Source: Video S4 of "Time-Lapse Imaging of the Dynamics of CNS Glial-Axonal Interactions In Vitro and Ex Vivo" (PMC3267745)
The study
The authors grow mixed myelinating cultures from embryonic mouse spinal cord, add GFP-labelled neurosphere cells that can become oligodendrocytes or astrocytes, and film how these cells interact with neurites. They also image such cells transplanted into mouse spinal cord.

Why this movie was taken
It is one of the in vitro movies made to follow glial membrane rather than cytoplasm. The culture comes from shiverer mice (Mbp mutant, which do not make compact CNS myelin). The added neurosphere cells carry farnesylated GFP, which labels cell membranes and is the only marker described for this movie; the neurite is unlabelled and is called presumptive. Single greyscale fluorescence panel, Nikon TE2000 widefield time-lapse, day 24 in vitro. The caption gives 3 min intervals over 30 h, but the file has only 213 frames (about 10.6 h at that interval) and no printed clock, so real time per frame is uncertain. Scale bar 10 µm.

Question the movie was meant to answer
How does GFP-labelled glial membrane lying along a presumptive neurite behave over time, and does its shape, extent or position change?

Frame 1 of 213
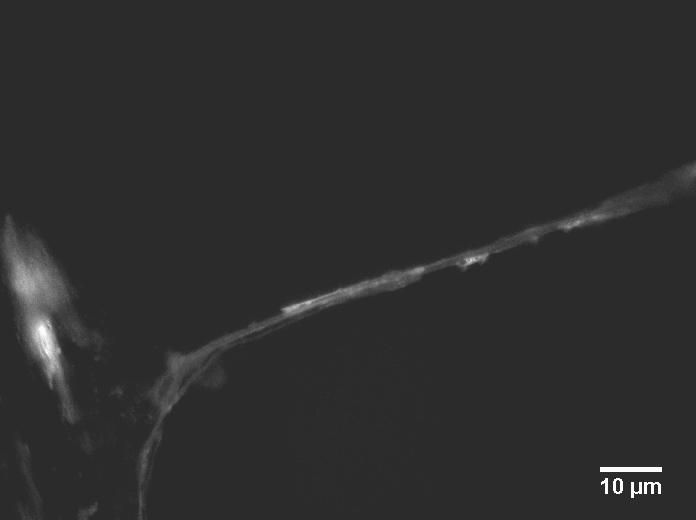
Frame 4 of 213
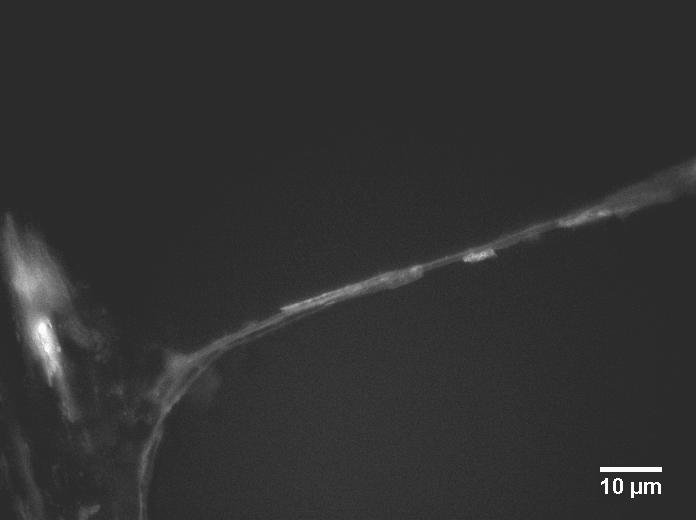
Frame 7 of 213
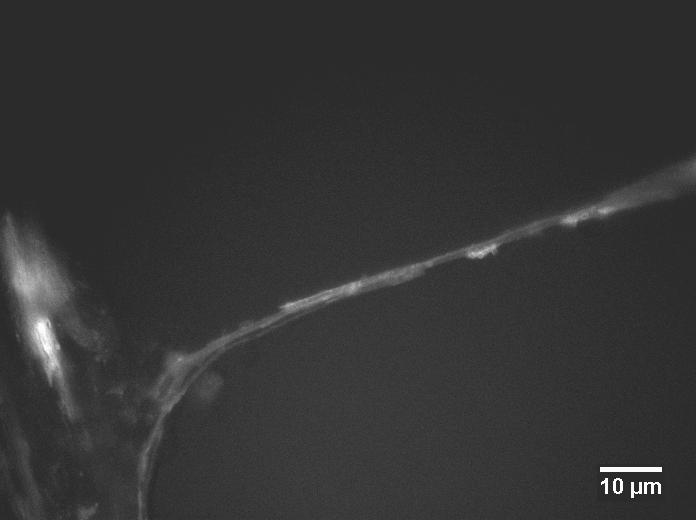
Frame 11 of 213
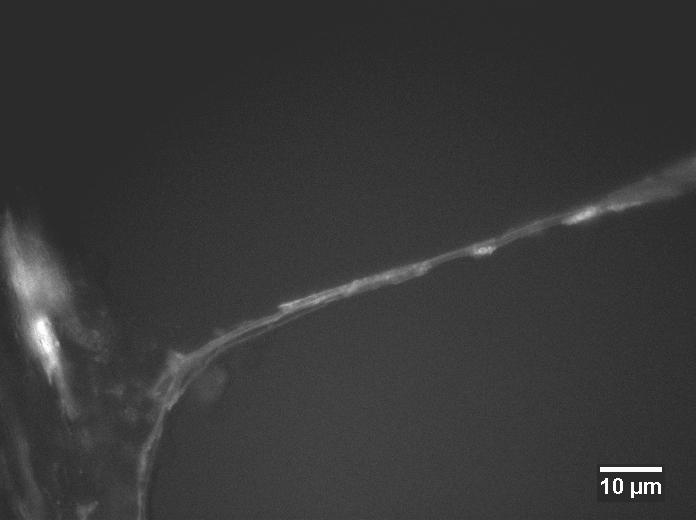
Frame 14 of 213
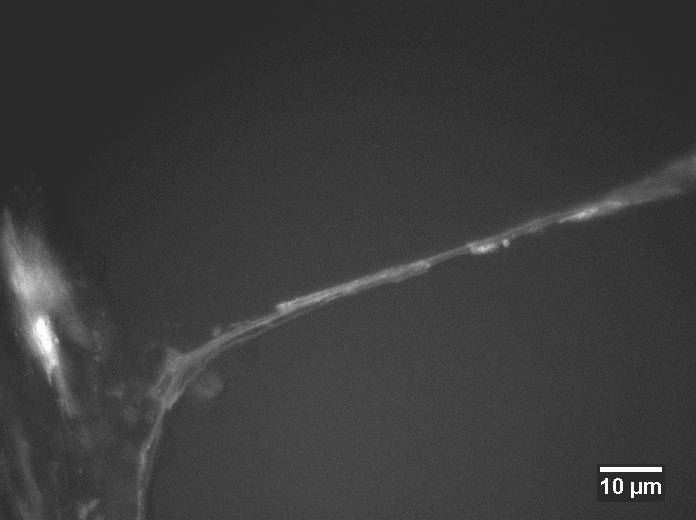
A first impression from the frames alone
A node-like gap is carried outward and narrows to about 2 µm but never closes. Frames: the gap moves outward by about 13 µm, narrows from about 7 to 2 µm, and then holds over the last 55 or so frames. Growth of the long stretch stops at about the same time. Established: myelin segments flanking a forming node of Ranvier approach each other and leave a short gap. Inference: this could be two glial segments converging and stopping on contact-range repulsion or an axonal barrier, in a culture lacking compact myelin. It could equally be one sheet with a thin neck. A mobile gap that keeps its identity argues against a fixed axonal site setting its position.

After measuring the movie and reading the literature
Moving membrane gap narrows but stays open
In one movie, one pinched spot in the glial membrane along a presumptive nerve fibre slid about 15 µm outward and narrowed from 7 to 2 µm without closing, but a thin glowing neck always bridged it, so it is not shown to be a node between two cells.

What cannot be tested comes first. This movie has one membrane colour, no axon label and no nodal stain, so it cannot say whether the gap lies between two cells, whether the axon moved, or whether a node was forming. The evidence is 1 gap in 1 movie; 0 of 5 other movies opened offer a comparable pair of facing stretches.

The gap itself is real. After straightening the fibre it can be followed through all 213 frames. Its centre moves outward from 43 to 58 µm, and its width falls from about 7 to about 2 µm. It is still a notch in the last frame. The claimed 55-frame hold is wrong: narrowing continues from 3.2 to 1.8 µm between frames 151 and 201, and only the last 20-25 frames are flat.

The nodal reading is insecure. A line of GFP about 1.0-1.3 µm wide bridges the gap; early it is dimmer than the stretch, late it is only narrower. The edges do not meet head-on: for about 130 frames both travel outward. One bright dot in the neck also travels outward, by about 4 µm (by eye), so neck material appears to be carried along. Membrane texture moves inward at the inner end and outward further out in frames 1-90. Against this, the tracking windows include the gap's own edges, texture was slower than the edges in frames 1-30, and the motion is step-like then and unfit by a line after frame 90. Passive stretching alone would widen the gap and thin the stretch; instead the stretch lengthens 2.4-fold and its summed GFP rises 2.2-fold, though focus may contribute. Carriage plus added membrane is my best account, at about 50%.

Stopping on contact is untested. Slowing begins near frame 130, when the gap is about 4 µm wide and the outer region also stops; the tip creeps on until about frame 186.

The authors say the cuffs formed "a single, united thick membrane sheath". Their Fig 6F shows this gap, with arrowheads over or close to it and an outer one; I found no measurement. Figure stamps suggest 4 min per frame (inference).

Nearest known is the convergence of oligodendroglial processes to a short gap in fixed tissue (PMC5387178). What remains new is a live track of one travelling gap. Same-lab work shows astrocyte-like membrane on neurites too. Two membrane colours, an axon label and Caspr/ankyrin G staining would decide it.

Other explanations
Overlapping possibilities, so the figures do not sum to 100%.

1. Two glial segments converging on a forming node, about 25%. For: 7 to 2 µm narrowing, blunt shoulders, known convergence in CNS node assembly. Against: continuous neck; both edges travelled the SAME way for about 130 frames, so catch-up and not head-on approach. Needed test (two colours, nodal stain) cannot be run.

2. Contact-range repulsion, about 10%. For: tip stops near the outer patch. Against: slowing began near frame 130 with the gap still about 4 µm wide, when the outer region also stopped. One event; no ablation.

3. Fixed axonal barrier. Before frame 130 under 5% if the axon was still; undecidable if the axon was pulled outward. The gap's mobility is therefore not decisive.

4. Passive stretching as the sole cause, about 15%. For: graded motion, fibre straightens, tissue at left shifts. Against: gap narrows, summed GFP doubles, velocity is not even.

5. Astrocyte or mixed membrane, about 15%. Farnesyl-GFP astrocyte-like cells contact neurites in similar same-lab shiverer cultures. No stain of this field found in the source.

6. Imaging artefact alone, under 5%. The far outer end changes focus; the gap is resolved and visible.

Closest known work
NEAREST: PMC5387178, Brivio 2017 (passages opened). CNS nodes form when contiguous oligodendroglial processes converge; gaps between process tips were measured at P6 and P21. Same: gaps between glial edges narrow. Differs: fixed tissue with glial and axonal markers. LEFT AS NEW: a live track of 1 gap that travels about 15 µm the same way on both sides while narrowing, in one shiverer-culture movie, without proof that it is nodal.

Others:
- PMC3267745 (source, passages and figures opened): gap visible in Fig 6F; no track or width found.
- PMC5846858 (passages opened): review of the same convergence account.
- PMC13676743 (passages opened): volume EM, P14 rat cortex; projections of neighbouring oligodendrocytes meet at prospective nodes; static.
- PMC4024314 (passages opened): same lab, farnesyl-GFP astrocyte-like membrane and blebs on neurites in shiverer cultures; no gap in the passages read.
- PMC8289411 (not opened; abstract start): mobile early nodal clusters in peripheral neurons; proteins, not membrane gaps.

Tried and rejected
- Stage drift as cause of narrowing: rejected, width is relative.
- Pure stretch as sole cause: disfavoured, gap narrows and summed GFP doubles.
- Empty gap: rejected, neck peak 32-42 above background.
- "Last 55 frames hold": rejected.
- Edge tracker jumps at frames 50-70 come at least partly from the GFP dot in the gap; widths there are less certain.
- Velocity tracking recovered a synthetic 3-px shift as 2.999; this checks the tracker, not whether texture marks membrane or axon. Fits after frame 90 are not used.
- Second-gap tracking was noisy (one jump to 75 µm); only its presence is used.
- Searches found no closer live example; open papers only.
- Not run: unlabelled axon motion (no channel), one cell versus two (no second colour).

